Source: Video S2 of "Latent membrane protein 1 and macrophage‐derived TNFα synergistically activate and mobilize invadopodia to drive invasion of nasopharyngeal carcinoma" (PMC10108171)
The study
The authors grow human nasopharyngeal carcinoma cells, with or without Epstein–Barr virus (EBV), on a thin layer of fluorescent gelatin. They test how macrophage products and viral proteins affect invadopodia, which are actin-rich protrusions that can digest the matrix under a cell.

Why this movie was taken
It compares live EBV-positive NPC43 cells given vehicle (Control, left column) or the cytokine TNFα at 10 ng/ml (right column). Cells express LifeAct-mCherry, which labels filamentous actin (red). The gelatin carries FITC (green); where it is digested, the green signal is lost and the area looks dark. Top row: merge of both channels, where overlap looks yellow to orange. Bottom row: LifeAct alone. Confocal live imaging; the label on the movie says 18 h. No clock or scale bar is visible in the frames supplied, and the frame interval is not given.

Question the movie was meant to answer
Do actin structures and the gelatin under the cells differ over time between vehicle and TNFα, and if so, where and how?

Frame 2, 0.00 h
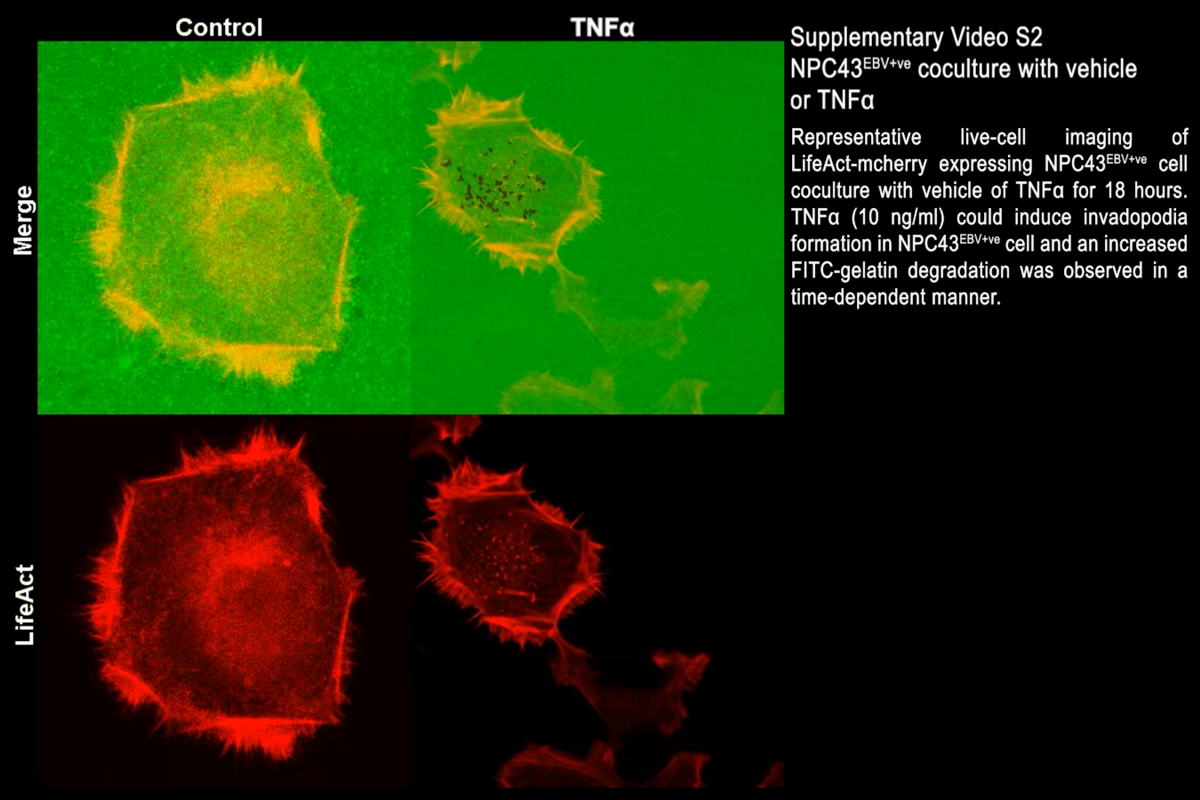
These nasopharyngeal carcinoma cells pull on the gelatin through actin bundles and adhesions at their edges and, when competent, digest it from beneath. In other carcinoma cells, invadopodia start as Arp2/3-branched actin cores with cortactin and Tks5, then mature by delivering proteases, notably MT1-MMP, to the ventral membrane. LifeAct reports the filaments, not the protease; lost FITC-gelatin reports digestion. Because the gelatin is not replaced, holes accumulate as a record, whereas actin cores can come and go. The experiment asks whether TNFα, a macrophage cytokine, shifts EBV-positive cells toward this digesting state.

The two cells already differ in this first frame. The vehicle cell is well spread, with taut peripheral bundles, a fringe of actin spikes and diffuse central LifeAct, over gelatin with no evident holes. The TNFα cell has a similar contractile rim but also carries discrete actin puncta beneath its central body, where many small holes cluster. This match makes the puncta probable invadopodia, while the spiky rim, over intact gelatin, is more likely adhesive or protrusive. Digestion therefore began before this frame, so it is no untreated baseline. Dimmer neighbours in the TNFα field show no obvious holes, suggesting that cells vary in their response.

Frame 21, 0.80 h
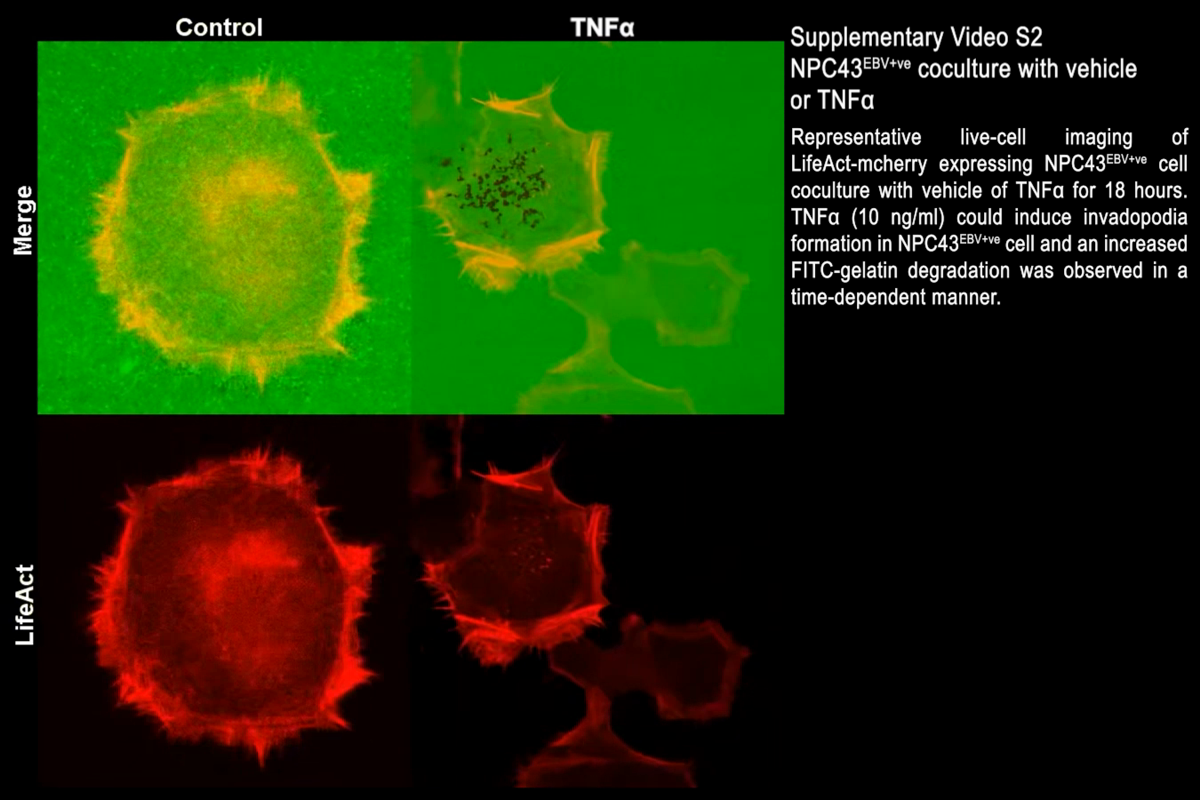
The TNFα cell keeps digesting gelatin while its actin cores turn over. Holes beneath it become denser and extend slightly toward the top of the cell, yet LifeAct puncta become fewer and fainter, leaving a small group near the inner side of the hole field. Cores probably disassemble after delivering protease, leaving lasting holes, although a slight focus shift could also hide some. The rim stays bright, arguing against bleaching alone.

This cell also remodels its contractile edge: its side nearest the hole field becomes concave while the opposite side extends slightly. The older holes stay in place, so some now lie at or just beyond its retracting margin. They record where the cell has been, not only where it is digesting now.

The vehicle cell repeatedly rebuilds its spikes and becomes rounder, but opens no evident holes. Peripheral actin turnover alone therefore does not account for digestion. The dim TNFα neighbours spread and change shape, also without visible holes, so motility and digestion remain separable.

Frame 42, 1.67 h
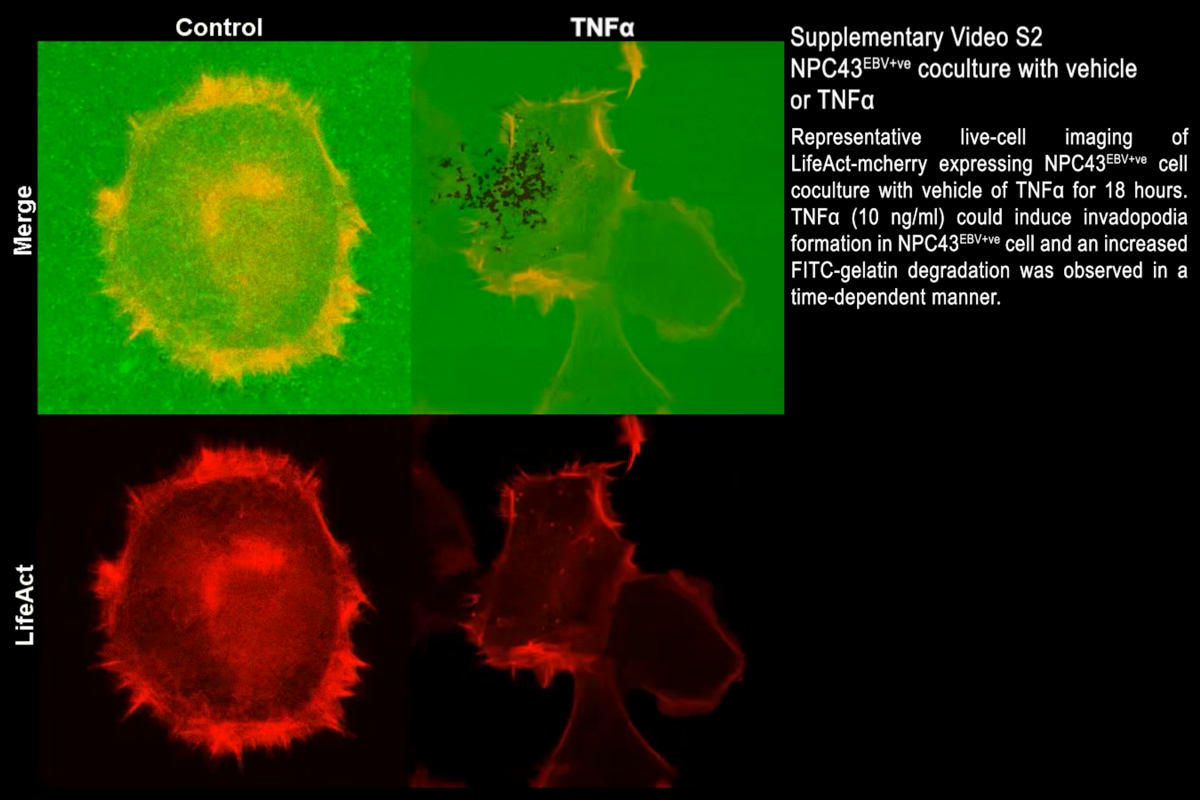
The TNFα cell is now moving off the gelatin it has digested. Its concave side withdraws across the hole field while its opposite side advances against the dim neighbour, so roughly half of the holes lie outside it. The straight bundle facing that neighbour is strong early, then breaks up as this side pushes out. Tension there probably relaxes, perhaps helped by cell contact, while rear contraction pulls the body forward.

Digestion keeps pace with this movement: total hole area roughly doubles, mostly as holes thicken and the field extends inward and upward beneath the cell. The earlier cluster of puncta gives way to sparse, scattered ones, consistent with cores reforming at new sites as the cell moves. The vacated holes stay fixed in place and few are added among them, so the releasing edge does not visibly drag the gelatin, and the dim neighbour that now reaches this side does not yet add clear holes.

The vehicle cell reshuffles its spikes and gathers central actin into an arc, yet opens no evident holes.

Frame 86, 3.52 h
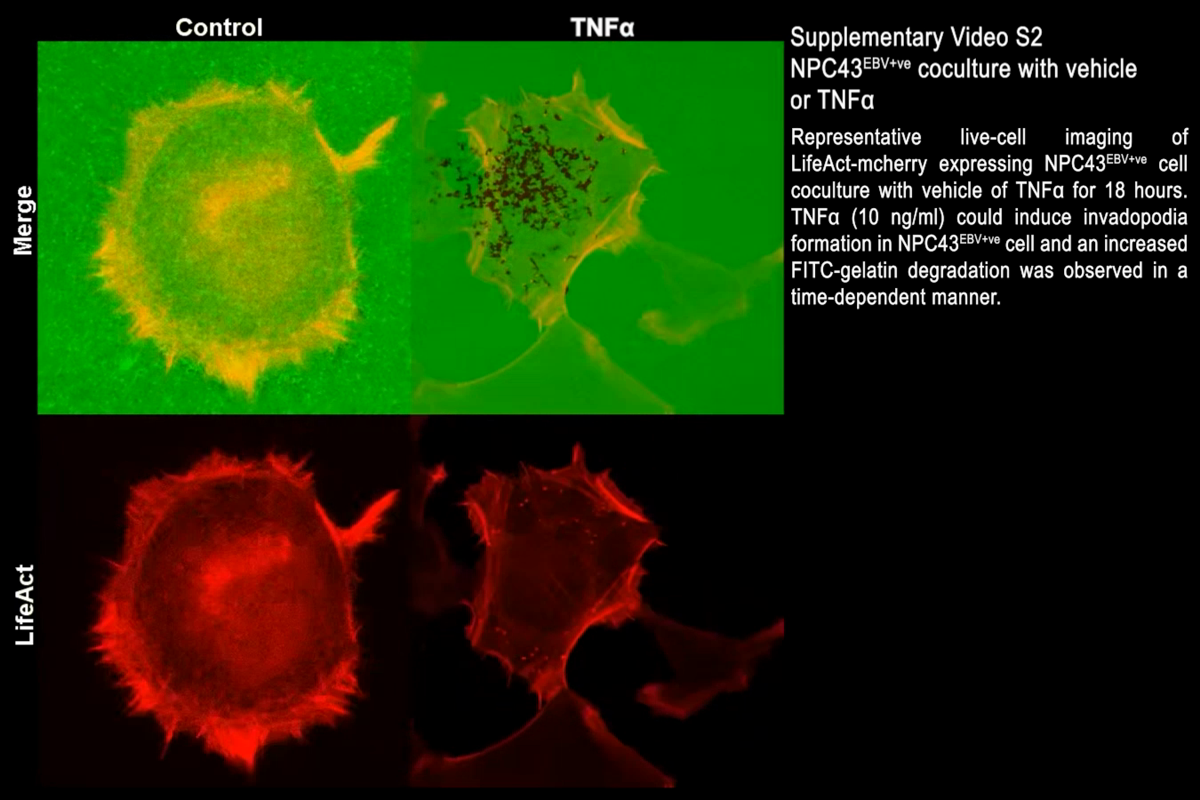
The TNFα cell reverses its retreat and spreads back over the digested gelatin, so the earlier move off the hole field was temporary, not sustained migration. A strong, straight actin bundle first forms along its concave side. Spiky protrusions then push out beyond it, leaving the bundle inside the cell, where it fades. Probably Rac/Arp2/3-driven protrusion overcomes local myosin tension, and the digested patch evidently still supports spreading.

Digestion continues and broadens: holes become denser and now appear toward the neighbour-facing side and the narrow lower end. LifeAct puncta persist in small, shifting groups, including near these newer outlying holes, which supports invadopodia reforming at new sites. The dense older field has few puncta, as expected of a cumulative record. The cell also loses most contact with its dim neighbour, while another dim cell spreads below without evident holes.

The vehicle cell keeps its central actin arc and lastly extends a large actin-rich protrusion from one flank, still without evident digestion.

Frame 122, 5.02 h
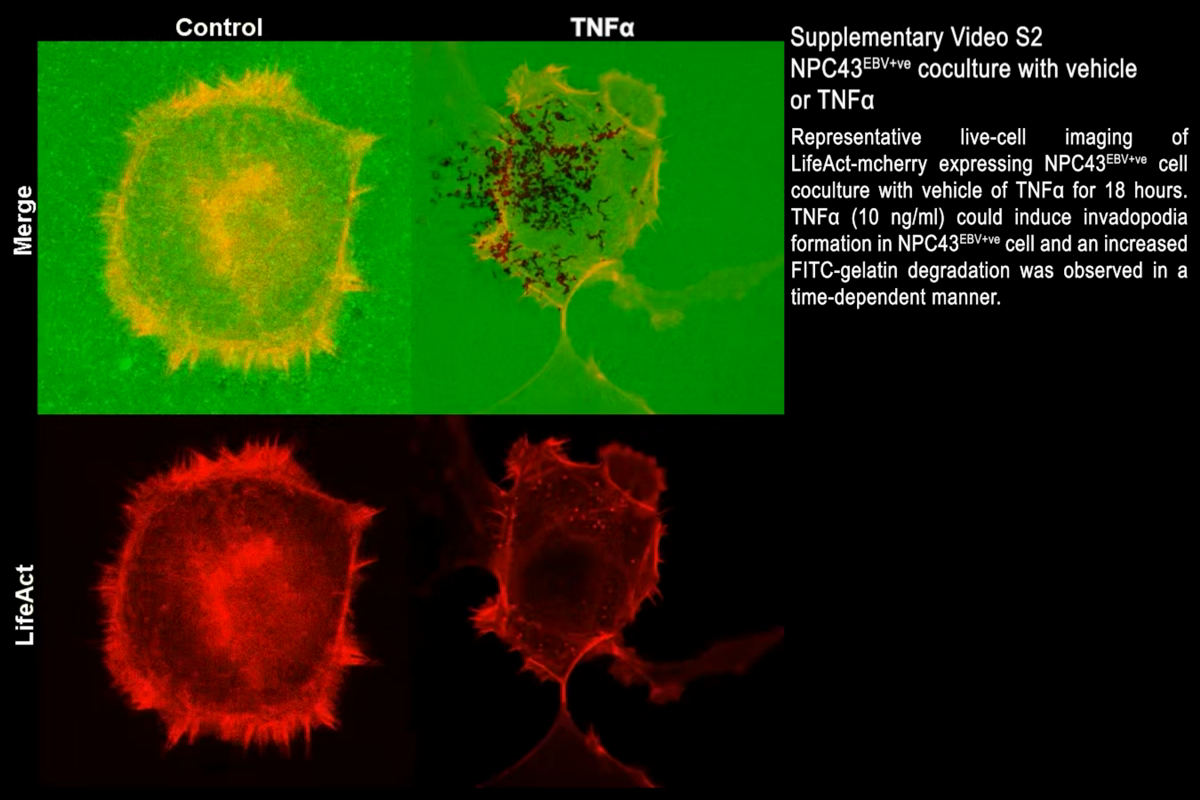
The TNFα cell enters a more active digesting phase, adding hole area about twice as fast as over the previous two hours. Holes thicken in the old field and fill in toward its lower end, and many now read as short, winding tracks rather than dots. One core appears just inside the outer rim at about 4.2 h over intact gelatin, which darkens beside it by 4.4 h and becomes a short track by 4.7 h, with the core still next to it. That supports cores that begin digesting within roughly ten minutes and then drift. LifeAct puncta become more numerous by the end, in an upper group and a band near the lower margin, although sharper focus may exaggerate this late rise.

The cell's edge again withdraws over the hole field, protrudes low on that side, then throws out a rounded lobe at its upper far corner. Its lower end narrows to a taut actin strand joined to the cell below, suggesting traction between them. A dim neighbour touches the hole-side edge, so it may contribute to the outlying holes.

The vehicle cell absorbs its flank protrusion into a corner within about 15 minutes and keeps its central arc, without evident holes.

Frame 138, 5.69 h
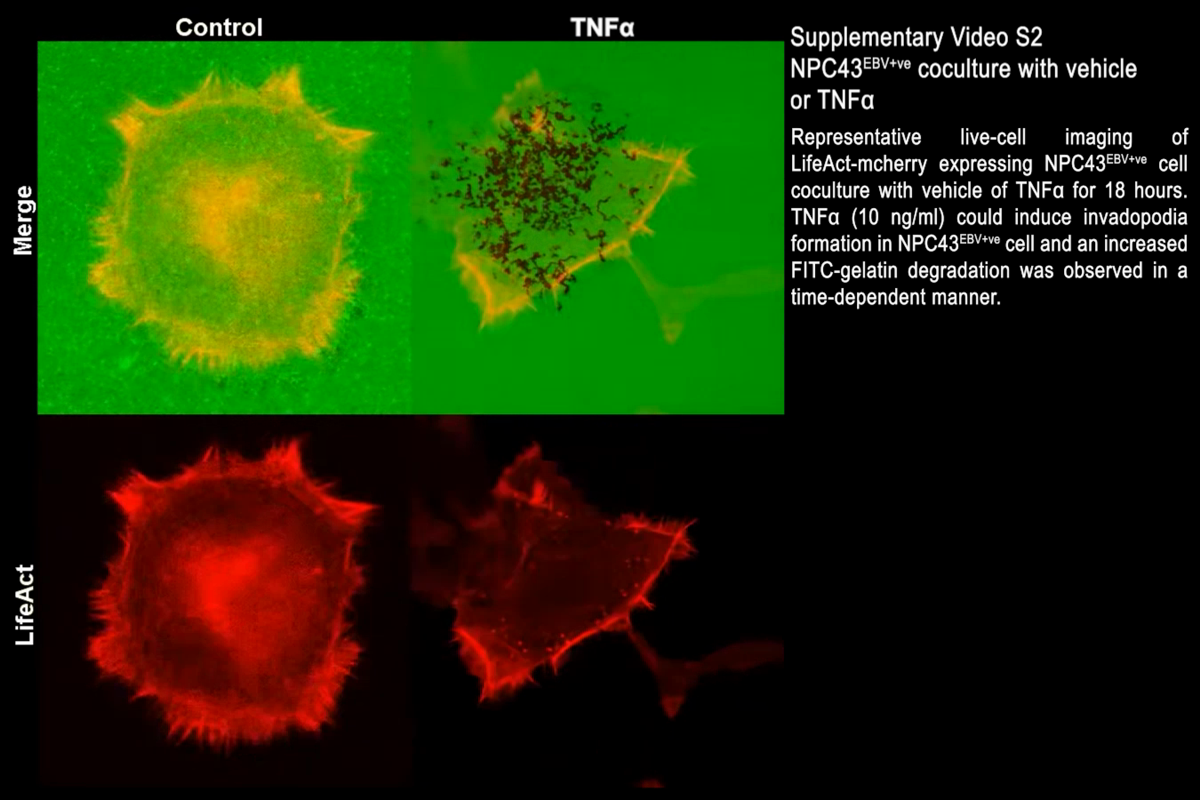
The TNFα cell loses its link to the cell below and redistributes its tension. The taut actin strand persists to 5.15 h but is gone by 5.23 h, with the lower cell recoiled almost out of view, which supports the idea that the two were pulling on each other. The freed end blunts, then spreads into a broad, spiky corner on the hole-field side. The upper lobe extends along the top of the cell, then withdraws from its far corner and ends on the hole-field side. The cell finishes kite-shaped, with a strong actin bundle, probably myosin-tensed, between two anchored corners.

Digestion continues at nearly the previous pace, adding almost a fifth to the hole area in 40 minutes, although LifeAct puncta thin out over the old field and remain mainly near the lower bundle and upper edge. Fewer cores therefore need not mean less digestion. Beside the outer bundle, a winding track lengthens and new small holes open next to fresh puncta. Some lower holes now lie just outside the shifted margin.

The vehicle cell condenses its central actin arc into a broader mass and regroups rim spikes into pointed corners, still without evident holes.

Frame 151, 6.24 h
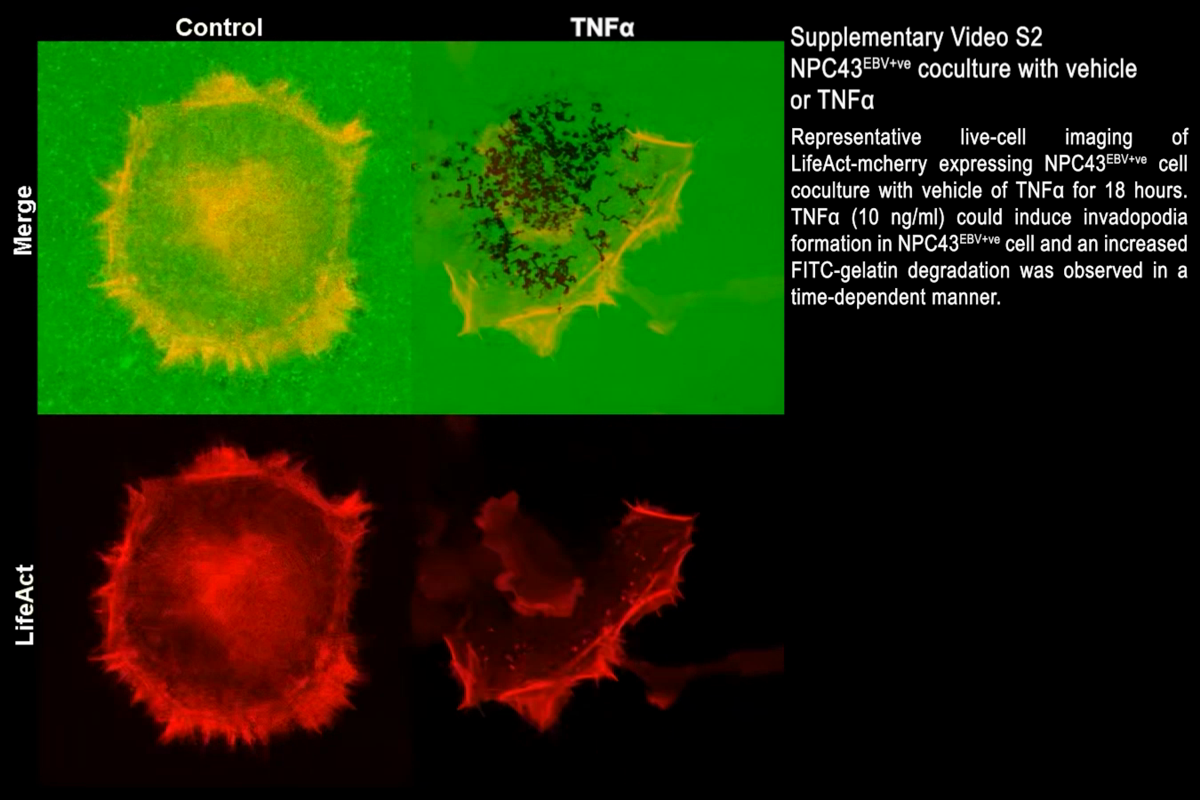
The TNFα cell withdraws from the upper hole field and collapses its kite shape into a crescent around the lower and neighbour-facing sides, where strong peripheral bundles probably carry most of its tension. Its lower margin broadens, then pushes out a new spiky point by 6.24 h.

The upper lobe, which I earlier assigned to this cell, now looks like a separate actin-bounded sheet. From 5.86 h it advances down over the holes behind a bright ruffled front, consistent with Rac/Arp2/3-driven protrusion. It may be another cell crawling in or a part of this one pulling free; LifeAct alone cannot distinguish these.

LifeAct puncta become clearer in a band just inside the crescent's rim, and they are already digesting: hole area grows by about a tenth beneath gelatin the cell keeps covered. Individual cores sit at the ends of thin tracks near the outer bundle, and one winding track lengthens toward that bundle with its core ahead of it. Invadopodia therefore work while drifting, so a single core can cut a line through the gelatin rather than a pit.

The vehicle cell smooths its pointed corners into an even fringe by about 6 h, then regathers them, still without evident holes.

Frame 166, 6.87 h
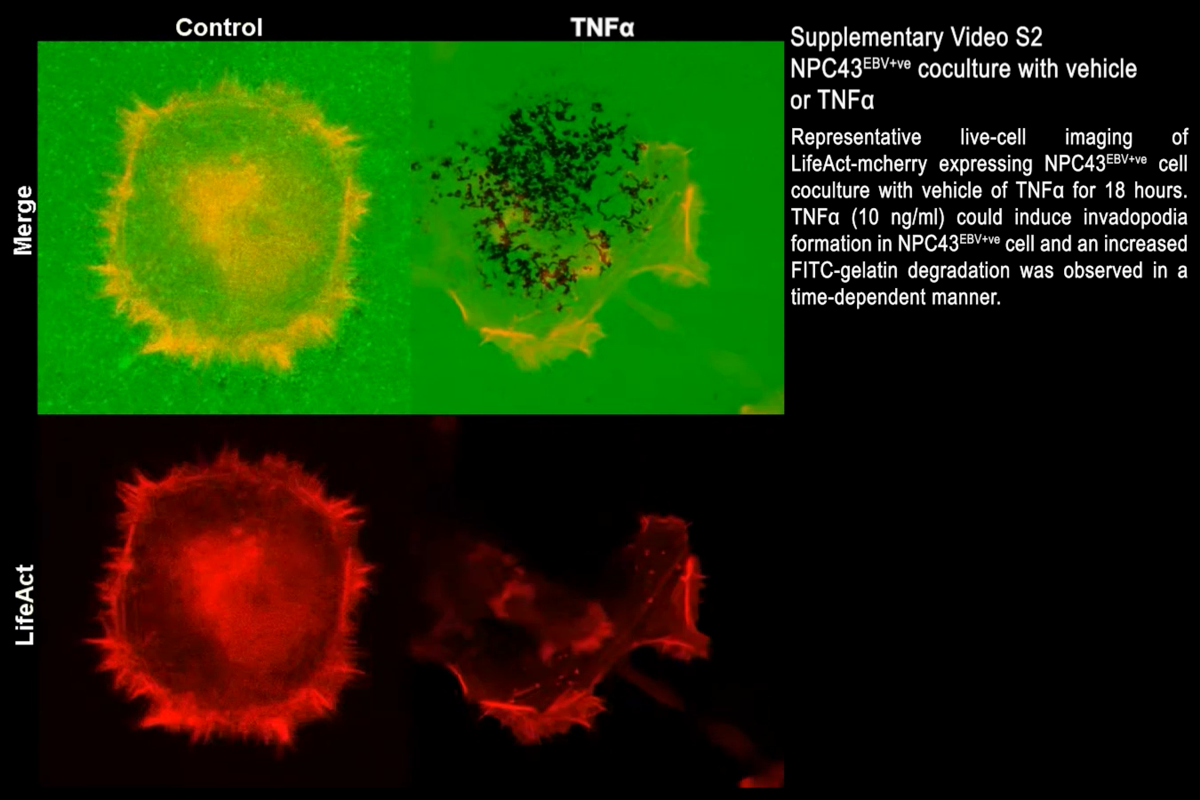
The TNFα cell gives up its single tensed outer edge and splits its protrusive effort between two lobes. The long bundle facing the dim neighbours holds until about 6.66 h, then divides as the upper lobe pushes outward. By 6.87 h that lobe has its own short, straight bundle, the lower lobe has a spiky fan beyond its bundle, and a concave waist joins them. Local loss of myosin tension probably lets Rac/Arp2/3-driven protrusion break through.

The ruffled sheet moves down toward the waist as its upper end withdraws, and its front breaks into patches by 6.87 h. From 6.57 h it looks continuous with dim LifeAct on the far side of the hole field, which favours an incoming cell without proving it.

LifeAct puncta persist in both lobes, and those in the upper lobe are digesting: holes beneath gelatin the cell keeps covered grow by nearly a fifth in 40 minutes. Small branched tracks extend from the hole field into the upper lobe and toward the waist, with cores beside them. A new hole also opens at the outermost far side of the field, where only dim LifeAct lies, so the dim cell there probably digests too.

The vehicle cell smooths its spikes into a more even fringe around its central actin mass, still without evident holes.

